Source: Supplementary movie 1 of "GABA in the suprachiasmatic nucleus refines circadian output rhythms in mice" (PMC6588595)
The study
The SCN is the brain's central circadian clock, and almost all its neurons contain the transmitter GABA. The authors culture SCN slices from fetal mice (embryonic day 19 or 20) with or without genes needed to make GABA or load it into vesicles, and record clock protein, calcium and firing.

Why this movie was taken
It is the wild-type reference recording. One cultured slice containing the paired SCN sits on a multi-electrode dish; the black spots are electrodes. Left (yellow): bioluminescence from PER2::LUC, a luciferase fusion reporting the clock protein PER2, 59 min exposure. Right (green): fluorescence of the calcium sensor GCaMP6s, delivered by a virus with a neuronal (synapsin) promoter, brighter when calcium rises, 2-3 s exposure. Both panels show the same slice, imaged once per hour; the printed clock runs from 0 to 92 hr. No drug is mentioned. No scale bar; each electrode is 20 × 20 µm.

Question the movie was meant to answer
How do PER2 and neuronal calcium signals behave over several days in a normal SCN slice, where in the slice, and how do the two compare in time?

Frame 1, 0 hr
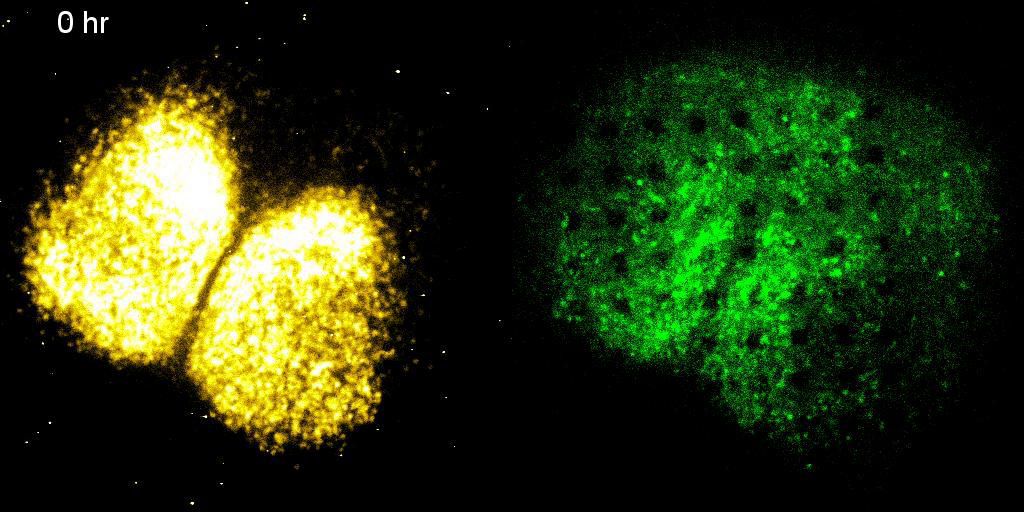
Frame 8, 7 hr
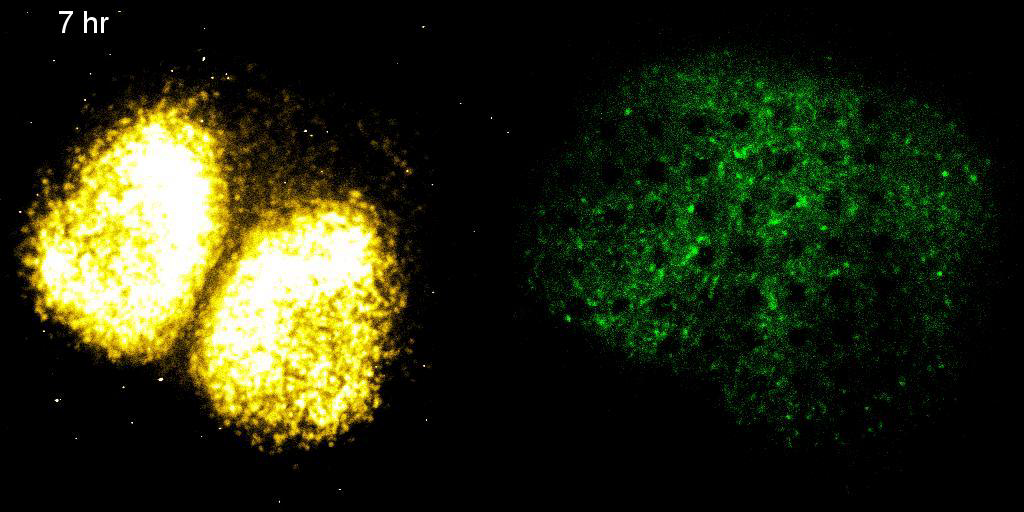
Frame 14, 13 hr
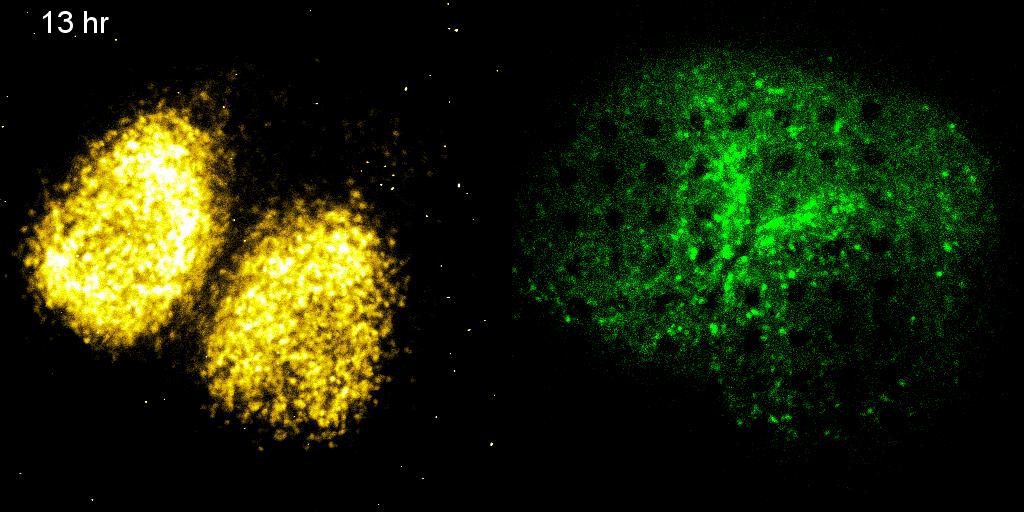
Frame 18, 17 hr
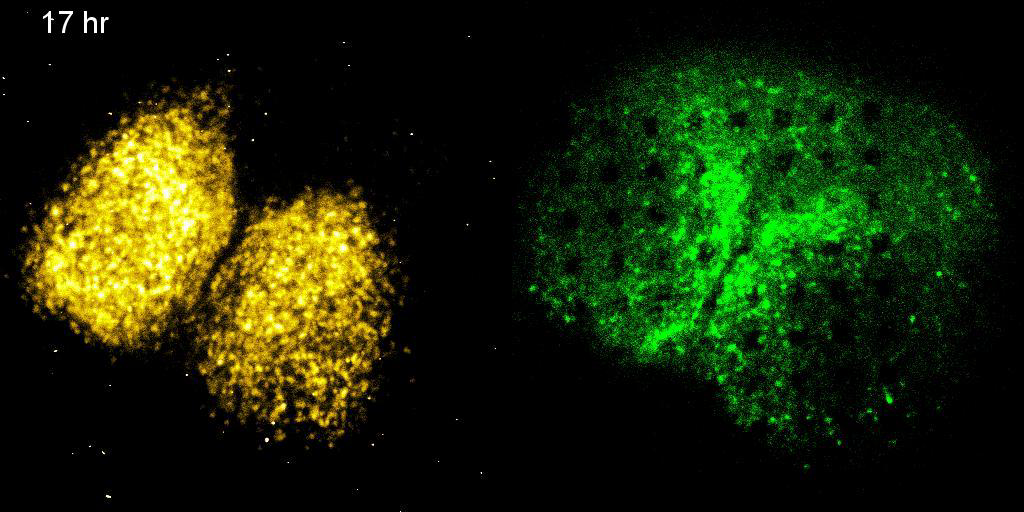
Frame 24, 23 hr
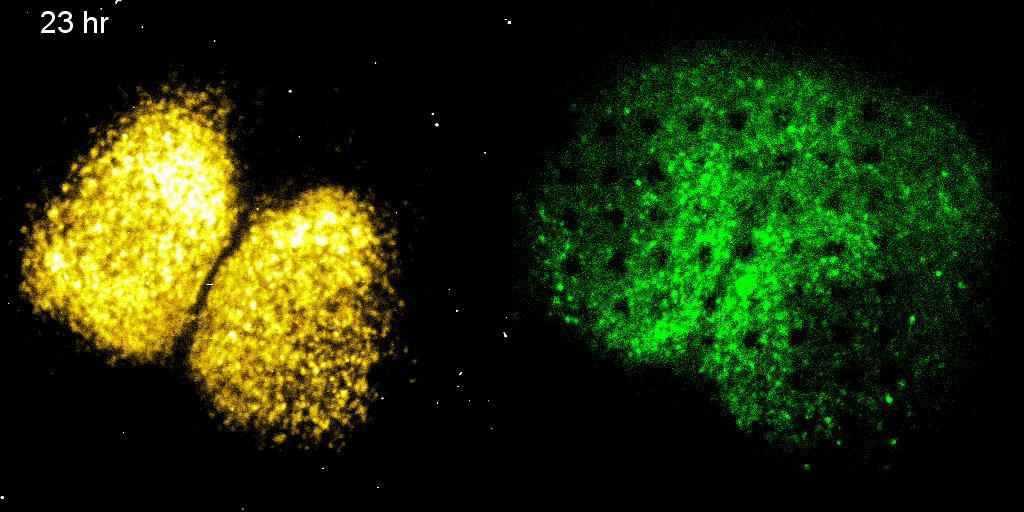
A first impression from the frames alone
Extra-SCN tissue seems to have the reverse calcium-PER2 relation: calcium is high about 8 hr after its faint PER2 signal. Seen: faint scattered PER2 signal in the dorsal notch and surrounding tissue rises to about 4 hr and again to about 28 hr, and is weakly present near 52-55 hr. Calcium there is low near 21, 45 and 66 hr and high near 36, 60 and 81 hr. PER2 there is thus close to SCN phase, slightly later than the rims, while calcium is roughly opposite to the SCN leaders and follows PER2 instead of preceding it. Inference: calcium in these cells may be imposed by SCN output, for example rhythmic GABAergic inhibition, rather than by their own clock. Established: reported SCN targets receiving inhibitory SCN input can be most active when SCN output is low. Light scattered from the bright nuclei could explain part of the faint PER2.

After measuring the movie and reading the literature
Tissue around the clock has weak offset rhythm
In one normal slice, calcium in the brain tissue around the SCN clock dipped on three successive days shortly before calcium in the SCN's core peaked, but this daily swing is weak, is sampled through rapid synchronized bursts, and has an unknown cause.

The deciding tests could not be run: there is no second multi-day wild-type movie, no SCN removal, and no GABA block with calcium imaged outside the SCN. The cause is therefore untested.

The SCN sits in a surround of other hypothalamic tissue that this paper images but never plots. The first reader proposed that calcium there runs in reverse relation to PER2.

The calcium part holds, weakly, in one slice. After the first 12 h, calcium outside the SCN fits a daily rhythm peaking near 9 h (33, 57, 81 h), against about 24 h in the SCN core and 15 h at the dorsal rims. Three of four expected troughs appear (20, 46, 66 h); the fourth is seen only in the notch. Significance against correlated noise is p = 0.01-0.04 for the whole surround and three of its four sub-regions after 12 h, but 0.24 for the whole surround over the full record. These regions fluctuate together and are not independent. The best period, 25.5 h, is longer than the SCN's. SCN scatter does not explain the phase. The surround is about 9 h from the core but only 6 h from the dorsal leaders, so 'opposite to the leaders' is not right.

The surround is noisy for a reason. Movie 3, apparently the same wild-type slice, shows it fluctuating by about 15% within seconds, in synchrony, while the SCN core varies by 1%. Each hourly 2-3 s exposure catches this at a random moment. The paper's statement that spikes are absent refers to the wild-type SCN.

PER2 outside the SCN is real in the first half day: spots persist between frames, and they are brighter at 12 h than at 22 h although the nearby SCN is dimmer. It also appears in the mutant movie over several cycles. In wild type it is close to background by day 2, and the calcium lag ranges from about 0 to 11 h depending on region and method. 'About 8 hr' cannot be defended.

Could SCN output impose the calcium rhythm? The troughs precede SCN core calcium and firing peaks by a few hours, which fits inhibition as known elsewhere. The mutant does not help: no rhythm was found, but one of wild-type size would have been detected only 12% of the time. A local clock and slow network drift remain live.

The paper reports no rhythm of the surround in any figure I viewed (Figs 1-4, Supp. Figs 2, 4, 5). Nearest opened work, PMC7528611, already shows SCN-inhibited targets firing when SCN output is low. What is left is one weak example in fetal culture, worth a test that samples the surround for minutes each hour.

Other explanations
1) Local clock in extra-SCN cells. For: real extra-SCN PER2 in WT in the first half day, and over several cycles in movie 2; PVN CRH calcium follows Per2 by about 3 h. Against: in WT, far PER2 nears background by day 2 while the calcium modulation is clearest after 12 h; display clipping could hide a low rhythm. 30%. 
2) Slow drift of a bursting network plus undersampling, no circadian rhythm. For: p only 0.01-0.04, 0.24 with the full record, best period 25.5 h, 3 of 4 troughs, one slice. Against: shuffling gives p <= 0.0005 after 12 h, lower envelope and window-deleted fits keep the phase. 35%. 
3) Optical or display artefact. Calcium: SCN scatter removal leaves the phase; jumps correlate 0.88-0.94 across extra-SCN tissue and 0.29 with SCN core, which argues against global gain or offset. 5%. PER2: excluded as sole source in far tissue on the first day; open for later cycles at the SCN edge, about 50%. 
4) Humoral SCN drive: untested.

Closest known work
Nearest: PMC7528611 (passages opened). Neurons of SPZ, PVN and thalamus inhibited by the SCN fire most when SCN output is low; SCN removal shows about 20% of neuronal rhythms depend on it. Same idea; differs in adult slices, firing rather than calcium, no paired PER2. It also notes that ex vivo targets do not globally run in antiphase. Left as new: a weak population calcium rhythm, in one fetal slice, with synchronous seconds-scale fluctuation of the surround. 
PMC8486846 (passages opened): PVN CRH Per2 peaks about midday, calcium about 3 h later; SCN VIP terminals inhibit these cells. Same order; differs in cell type, mostly in vivo. 
PMC5562299 (passages opened): calcium leads PER2 by 4-6 h in SCN, a small dorsal SCN group is antiphase or lagging; surrounding tissue treated as non-rhythmic background. 
PMC3084722 (passages opened): extra-SCN PER2::LUC oscillators. 
PMC5290527 (word search for extra-SCN terms, no match): combined PER2, calcium and firing recording. 
From memory, not read: Enoki 2017 and Wu 2018 (PNAS) on voltage/calcium in SCN, SPZ and PVN, the second on ultradian calcium; not found by title, guessed ids not open. They could reduce novelty further.

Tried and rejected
Using VGAT-/- as support for GABA: rejected; with a WT-sized rhythm injected, the test detects it in 12% of runs. It also cannot isolate SCN output, since GABA release is missing everywhere. 
SCN calcium scatter: removal at three widths and up to 60% keeps phase near 9 h. Global brightness change: jumps hardly touch the SCN core. 
PER2 scatter alone: fails on timing and brightness-matched comparison; background control for spot persistence about zero. 
Lower envelope: same WT phase, no usable VGAT-/- phase. 
Went against the reading: first-day amplitude 0.03; window phases 8.3, 10.1, 9.9 afterwards; full-record p 0.24; left rim p 0.22; best period 25.5 h; left-rim trough at 50 h rather than 46 h and an extra right-side trough at 74 h.

